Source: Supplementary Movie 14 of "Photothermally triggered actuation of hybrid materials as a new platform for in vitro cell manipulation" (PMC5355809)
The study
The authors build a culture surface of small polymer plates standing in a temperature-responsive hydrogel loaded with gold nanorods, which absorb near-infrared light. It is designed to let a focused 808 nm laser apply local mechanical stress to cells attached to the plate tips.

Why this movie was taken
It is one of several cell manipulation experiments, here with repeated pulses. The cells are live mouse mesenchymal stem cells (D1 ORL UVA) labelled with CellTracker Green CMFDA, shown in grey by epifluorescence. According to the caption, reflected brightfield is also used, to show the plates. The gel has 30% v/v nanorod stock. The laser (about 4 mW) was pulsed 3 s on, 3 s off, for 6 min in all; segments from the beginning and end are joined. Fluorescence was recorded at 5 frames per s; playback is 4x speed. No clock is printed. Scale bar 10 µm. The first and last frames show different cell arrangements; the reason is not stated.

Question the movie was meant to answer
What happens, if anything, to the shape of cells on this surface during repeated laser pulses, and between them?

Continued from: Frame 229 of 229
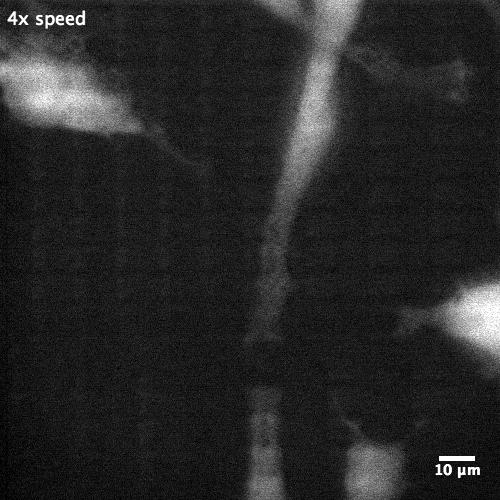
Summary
These mesenchymal stem cells hold themselves spread by pulling with actomyosin against several adhesions, and the heated gel locally displaces the plates they grip. No clock is shown; at 5 frames per second, frames 1–229 span nominally 46 s. Blank frames 70–79 probably mark the join, where minutes may be omitted.

In frames 1–69 the cells repeatedly move together, keep their shapes and show no laser glow, so the stage was probably being moved. From frame 80 they are nearly still. A faint glow, probably the laser spot, then switches on four times beside the upper cell's tail (frames 92–100, 115–123, 158–165, 200–206). Each time the left spindle's end is drawn 2–3 µm toward the tail and relaxes afterwards, while more distant cells hardly move. A small shared shift at frames 187–190 is not a pulse response.

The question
Yes: cell shape changes during the pulses and recovers between them, but only near the spot. The left spindle's end moves about 2.4, 2.0, 2.2 and 2.8 µm in the four pulses, mostly within a second, stretching roughly the last 15 µm of the cell by about 15%. The tail's lower part moves 0.7–0.9 µm toward the spot each time, and its end is drawn the other way in the first three pulses, so this part shortens. After each glow the spindle's end returns roughly exponentially, with a time constant of nominally 1–2 s. It recovers nearly fully if given several seconds, and rests about 0.5 µm nearer the tail after four pulses. The middle cell's blunt end and the bright cell's foot show no matching movement, and no visible anchor fails.

The movie cannot say how force is shared between plates and cell, or whether adhesions or actin changed, because the dye only outlines cytoplasm. The glow is shorter than the stated 3 s and its spacing is irregular (about 3 to 7 s), so true pulse timing is uncertain.

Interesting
1. The spindle's end behaves almost elastically. Bare plates in a companion movie relax with a similar course, so gel reswelling probably sets the pace; a viscoelastic cell could do the same. In smooth muscle cells, a 10% stretch lasting 4 s cut traction by about 70%, with slow recovery over minutes (PMC2917357), so a recovered outline need not mean recovered tension. I am confident of the motion, not of its cause. Tracking plates with and without attached cells, alongside an actin label, would separate these.

2. Bands about 8 µm apart cross several cells (frames 34–40), matching the row spacing of the faint plate lattice. The lattice's columns change spacing along a seam where the upper cell's squared tail ends. Plates probably set where cells anchor and stop. I am fairly sure of the match, less of the cause. Imaging the plates with tagged paxillin, and changing their spacing, would test this.

3. Thin processes, including the bright cell's forked foot and the crosswise cell's strand, persist from frame 80 to frame 229 and scarcely move during pulses. They could be load-bearing anchors or trailing retraction fibres. Cutting one by laser and measuring recoil, with actin and adhesion labelled, would separate these.

